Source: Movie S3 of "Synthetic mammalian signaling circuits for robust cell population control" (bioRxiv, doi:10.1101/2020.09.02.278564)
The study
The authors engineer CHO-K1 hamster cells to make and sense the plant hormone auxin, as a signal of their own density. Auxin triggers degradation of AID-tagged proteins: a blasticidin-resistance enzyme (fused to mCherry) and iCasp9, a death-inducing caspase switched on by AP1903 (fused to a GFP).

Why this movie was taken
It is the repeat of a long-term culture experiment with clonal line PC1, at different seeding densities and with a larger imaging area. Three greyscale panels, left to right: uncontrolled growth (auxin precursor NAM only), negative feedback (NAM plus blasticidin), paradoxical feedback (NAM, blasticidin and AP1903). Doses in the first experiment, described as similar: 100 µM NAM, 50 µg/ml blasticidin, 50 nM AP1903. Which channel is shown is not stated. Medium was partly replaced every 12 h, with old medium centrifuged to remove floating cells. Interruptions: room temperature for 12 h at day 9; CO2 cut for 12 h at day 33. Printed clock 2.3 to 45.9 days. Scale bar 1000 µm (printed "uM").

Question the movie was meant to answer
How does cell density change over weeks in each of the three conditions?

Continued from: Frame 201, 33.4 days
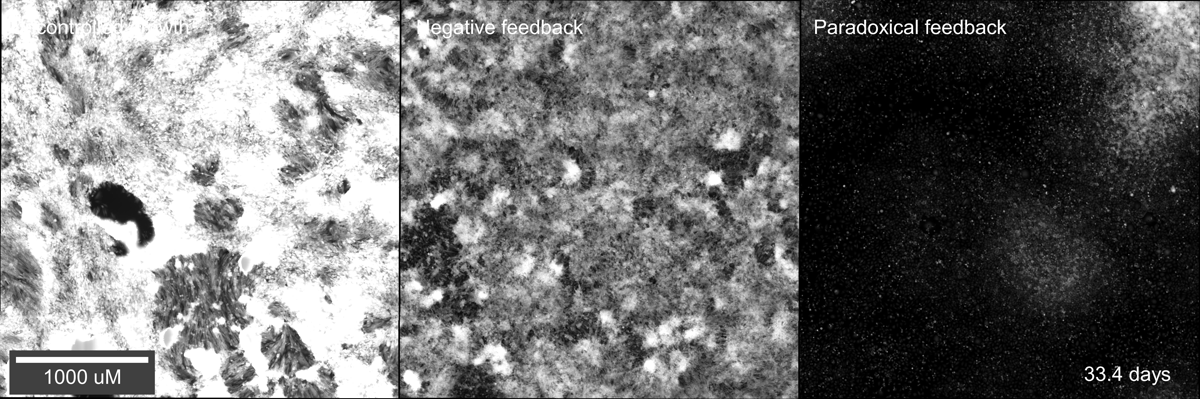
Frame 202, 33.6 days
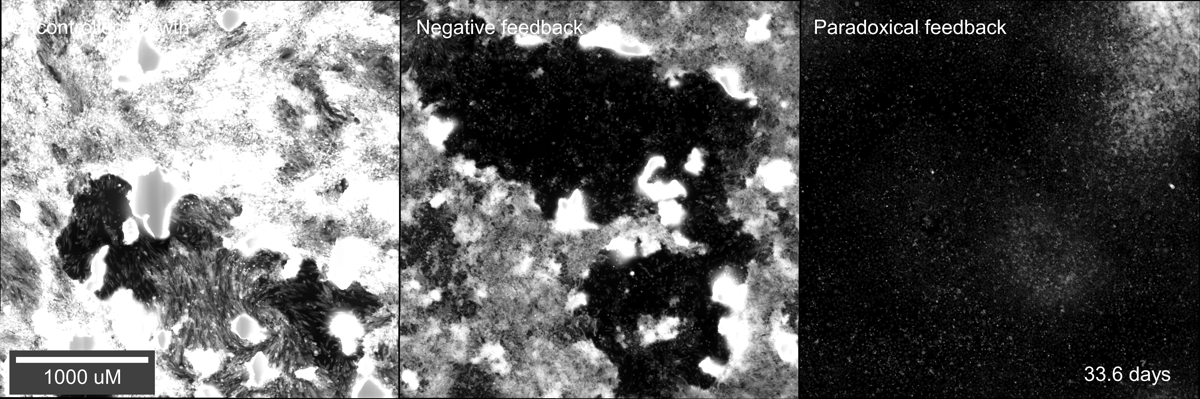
The two dense cultures lose large pieces of tissue by mechanical failure within about five hours. The negative-feedback layer, nearly continuous at 33.4 days, now has openings more than a millimetre wide, with sharp margins and very bright, heaped or curled flaps. Intact sheets probably peeled under their own tension once adhesion failed; cell-by-cell blasticidin killing should instead thin the layer gradually. Dim, scattered cells, some elongated, remain on the exposed floor as possible founders for regrowth, though their viability is unknown.

The NAM-only tissue tears at the same time without blasticidin: its separate windows join into one broad gap over aligned cells, with thick clumps around it. This argues against a renewed auxin brake. The CO2 interruption may have weakened adhesion through a pH shift, with medium-change shear finishing the job.

The sparse paradoxical population keeps its groups and scattered cells, dimming slightly at most. Low density may spare it this sheet tension, so the negative-feedback loss does not overturn apparent escape.

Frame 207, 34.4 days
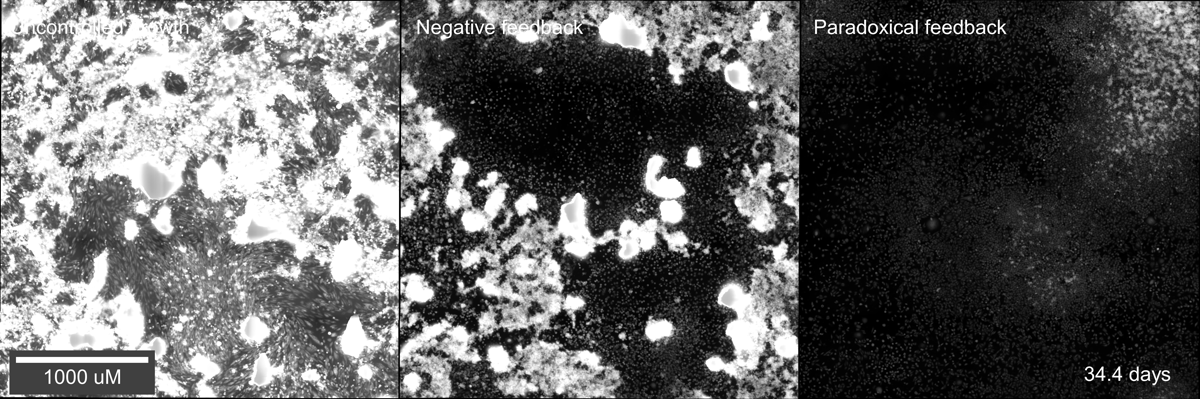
Cells in all three cultures now seem to lose their spread shape, and the dense tissues break up from within. Tear margins change little until about 34.1 days. By 34.2 the remaining negative-feedback layer has crumbled into compact clumps separated by dark ground, and the NAM-only upper tissue has become mottled with gaps. On the NAM-only floor, the streams of long, aligned cells blur into shorter cells dotted with bright, round ones, probably cells rounding up, dying or shed from above.

The paradoxical upper group also turns coarser and grainier. My earlier idea that low density spared it was therefore too simple: it avoids sheet tearing, but probably not the stress. A response shared across drugs and densities points to the CO2 interruption, perhaps alkaline medium weakening adhesion, rather than the auxin circuit.

Many small, evenly scattered cells become distinct on the negative-feedback floor, too quickly for division. They were probably already there, or resettled. Their survival will decide whether it regrows.

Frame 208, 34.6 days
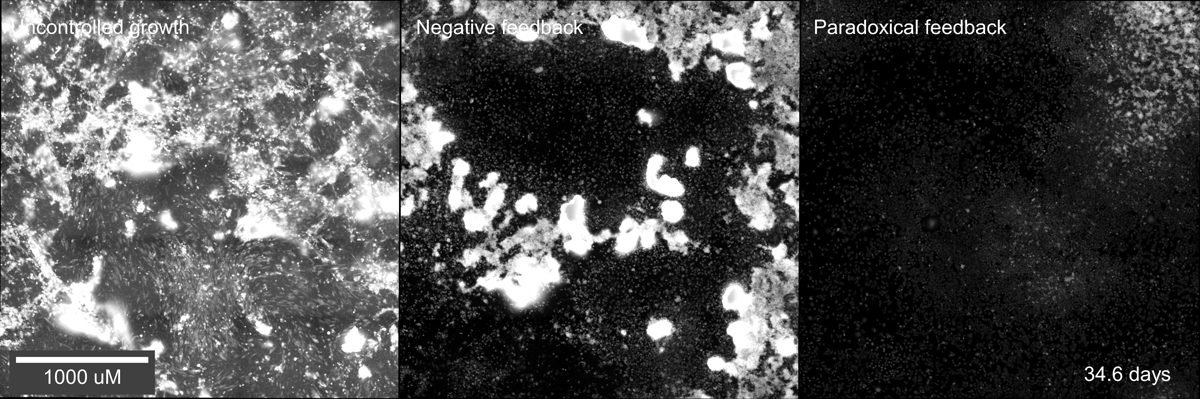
Both dense tissues keep shedding their upper layers. In the negative-feedback culture, the lower remnant lets go of the floor within about five hours: part of it gathers into a thick, very bright mass at its free edge, while the patch below disappears. My description of the layer as "crumbled" went too far, because this part still held together enough to fold. Neighbouring clumps keep their positions, so loss is local, as expected if weakened adhesion gives way to tension or medium-change shear rather than blasticidin killing. Dim, scattered cells remain on the newly bared floor; their viability is unknown.

In the NAM-only culture, the upper tissue thins to a ragged network and some large mounds vanish, exposing more floor where aligned cells still cover much of the ground. The basal layer has therefore outlasted the stress so far. Losing this many producers should lower auxin in both cultures.

The paradoxical upper group becomes dimmer and more clustered, but stays in place without collapsing.

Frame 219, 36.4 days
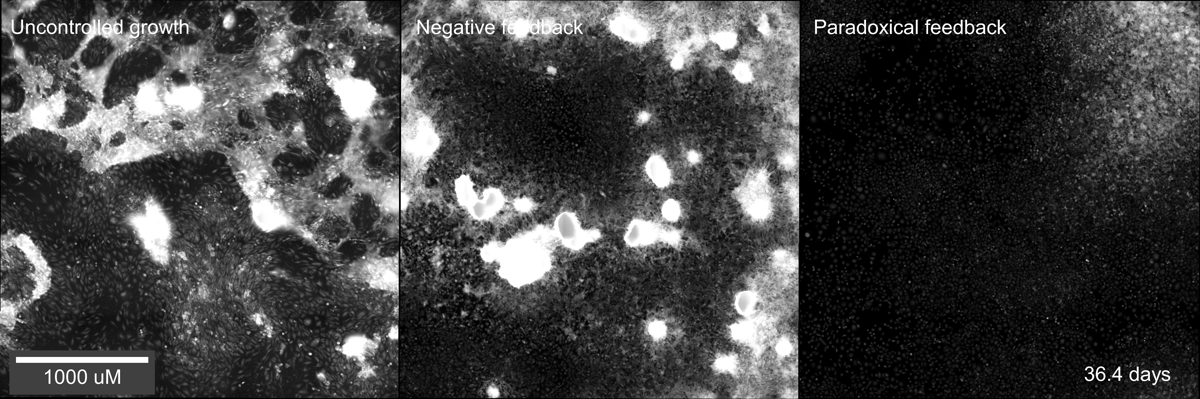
Cells in the two dense cultures are recovering from the stress. In the NAM-only culture, most bright, round cells disappear by 34.9 days and the floor cells become distinct, many spindle-shaped or oval, so the basal layer remains attached. The ragged upper network gathers into smoother strands around rounded windows, as expected if cell contacts and tension return. Shedding continues in steps: a large flap and its strands vanish between 35.4 and 35.7 days, and a thick clump on the floor by 36.1 is probably a drifting piece that landed.

Under negative feedback, cells gradually cover ground between the clumps, whose neighbours lose their sharp margins, though the central clearing remains dim. Division and respreading of floor survivors probably both contribute. Regrowth in blasticidin fits lower auxin restoring the resistance enzyme, but also escape from control.

The paradoxical upper group persists and looks less clumped, while the central group brightens at 34.9 days, then fades into evenly scattered cells. Dispersal, loss or dimming could explain this; there is no rebound.

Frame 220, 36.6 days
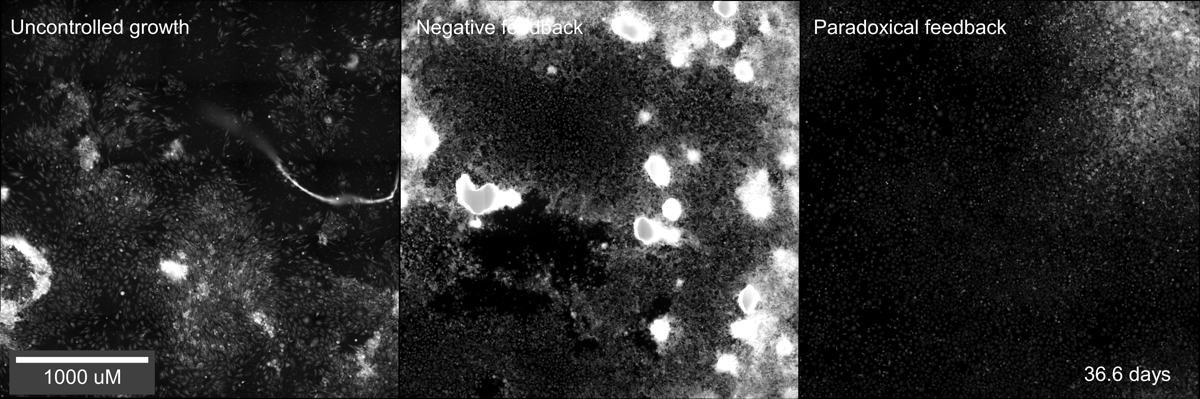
The NAM-only culture loses almost all of its upper tissue within about five hours, ending the stepwise shedding. One thin cord remains, sharp at one end and blurred at the other, so it is probably a rolled strip still tethered while its free end floats above the floor. Spindle-shaped cells persist in several former windows, but much of the ground under the network is nearly bare. The sheet probably carried its own attached cells away, so the basal layer was less complete than I suggested. Renewed tension after the stress may have primed this, with medium-change shear as a possible trigger.

Under negative feedback, the largest folded mass also leaves, exposing black, ragged-edged patches in the cell cover, while clumps beside it join into one larger mass. Surrounding cover holds, which favours local tearing over blasticidin killing.

The paradoxical population, with no thick sheet to peel, keeps its upper group and scattered cells. The sudden NAM-only loss is therefore mechanical, not density control.

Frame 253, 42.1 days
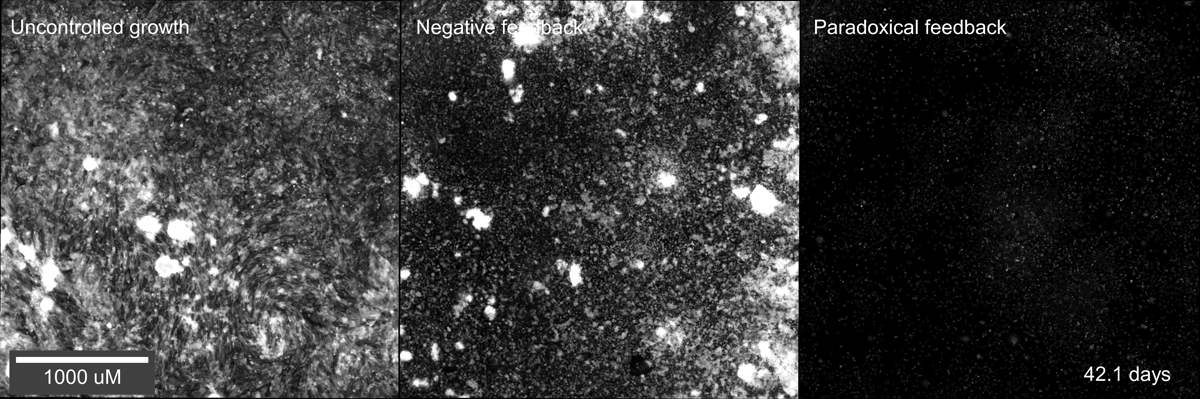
The three populations diverge again, now without a shared stress. In the paradoxical culture, the upper group densifies until about 38.4 days, then thins over three to four days: its continuous cover opens into separate cells, leaving a sparse scatter by 42.1. A fainter central group gathers from about 39 days and persists, so the loss is strongest where cells were most crowded. Visible cells fall by about a third after 40 days, to roughly the same low level as at 22 days, though some may also dim. Rising auxin probably removed resistance enzyme and restored blasticidin killing, a delayed brake resembling the decline after 20 days; iCasp9 killing of auxin-blind cells remains possible but unseen. The population is cycling rather than holding one density.

The NAM-only survivors spread and divide across the bared floor, covering nearly all of it by about 39 days, then build aligned streams with a few mounds by 41–42. The basal layer was therefore patchy but viable.

Under negative feedback, the sharp black patches soften within about four hours and are largely covered by 37.4 days, too fast for division alone, so respreading or resettling probably helped. Fresh patches then open at another margin by 37.7 and near the top by 38.7, as more thick tissue peels, and these also refill. The thick layer fragments and sheds mounds, leaving coarse, still extensive cover. Partial braking is possible, but apparent escape largely persists.

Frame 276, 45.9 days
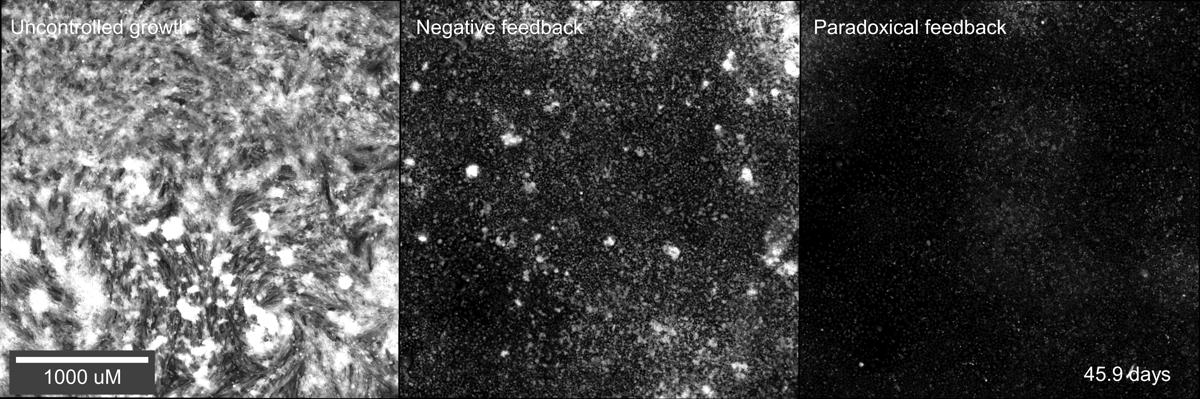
The negative-feedback population sheds its upper layers yet remains crowded. Bright piled tissue along one side disappears by 42.8 days, briefly exposing black patches that mostly fill by 43.4, too fast for division alone. Closely packed cells then cover nearly all the ground, while clumps appear or vanish abruptly, probably drifting and landing. This stepwise loss favours peeling over the partial braking I suggested, so apparent escape from blasticidin persists to the end; mutation remains unproven.

The paradoxical population stops thinning and starts another recovery. Its visible cover rises from about a fifth to nearly half of the field, as cells become denser in the centre and near two edges, mostly after 43.9 days. The negative-feedback layer brightens far less over this time, so a shared brightness change does not explain the rise. Falling auxin is probably restoring the resistance enzyme, although many cells are dim and some of the gain may be recovering signal. It still ends far sparser than the others, on the upswing of another cycle rather than at a steady density.

The NAM-only cells keep building on their closed layer, with mounds multiplying and aligned streams thickening and brightening. With no drug selecting against crowding, only detachment has visibly reset their density.

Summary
PC1 cells convert NAM into auxin, a shared signal that should rise with cell number. Auxin degrades the blasticidin-resistance enzyme, so crowding becomes toxic in blasticidin. With AP1903, auxin also removes iCasp9, so auxin-blind cells should die.

All three cultures began as sparse islands. The paradoxical population already grew more slowly in the second day. NAM-only cells closed their layer by about 4.8 days, then piled into aligned streams and mounds. Both drug-treated populations overshot and crashed to remnants, paradoxical by about 7.2 days and negative feedback by about 7.8. Surviving colonies regrew from about 9 days, joined by newly settled cells at 11.9–13.5.

Negative-feedback cells then closed their layer by about 20 days and stayed crowded, apparently having escaped the brake. Paradoxical cells thinned after 20 days to a trough at 22.2, regrew by 25.9, redistributed, thinned again from 38.4 to 42.1, and were recovering at the end. This fits delayed control.

The dense tissues tore and shed, especially at 33–36.6 days, around and after the CO2 interruption, then largely refilled.

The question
The movie answers partly. Uncontrolled cells double about every 0.8 days, reach confluence by 4.8 days and stay dense until sheets detach (20.5–22.0 and 33.2–36.6 days), covering the floor again by about 39. Negative feedback gives one overshoot and crash (peak 4.8–5.3, remnant by 8.9 days), then a dense layer from about 20 days, lost mainly by peeling. The paradoxical population also crashes, but afterwards swings at lower, patchy density, with troughs near 22 and 42 days, and ends far sparser than the others. It persists without visible overgrowth but does not settle at a steady density. In the movie of the first experiment, negative feedback crashed twice before staying confluent, so the number of cycles before escape varies. One field per condition, saturation, brightness steps, piling, resettling and two interruptions prevent reliable counts in dense cultures. Genetic escape, and its suppression by iCasp9, cannot be shown here.

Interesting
First, the second negative-feedback layer does not thin as the first did within a day of its peak. Auxin-insensitive or otherwise resistant cells may have taken over; I am moderately confident. Test by re-challenging recovered cells with auxin and blasticidin, measuring enzyme-mCherry loss, and sequencing the receptor and AID tag. Measuring auxin would exclude lost production.

Second, from 1 to 3.5 days the paradoxical population doubled about every 1.4 days, against 0.7–1.1 in the other two, while still sparse. Only AP1903 distinguishes it from negative feedback, so iCasp9 at low auxin probably slowed it; the later regrowth showed no such lag. Add auxin to sparse cultures and count caspase-positive cells.

Third, dense tissues peel as sheets, leaving aligned cells, sparse cells or bare floor. Contractile tension may thus reset density independently of the circuit. Peeling is clear; its cause is less so. Inhibit myosin or ROCK, strengthen the matrix coating, and vary CO2 and medium flow separately.

Fourth, isolated cells appeared in steps about half a day apart, the spacing of medium changes, first in the paradoxical culture (11.9 days) and then in both (12.4), and many sites later grew. Resettled cells may speed recovery and spread rare resistant clones. I am fairly confident they settled, but not about their source. Label or barcode colonies, sample the centrifuged medium, and compare recovery with and without its return.

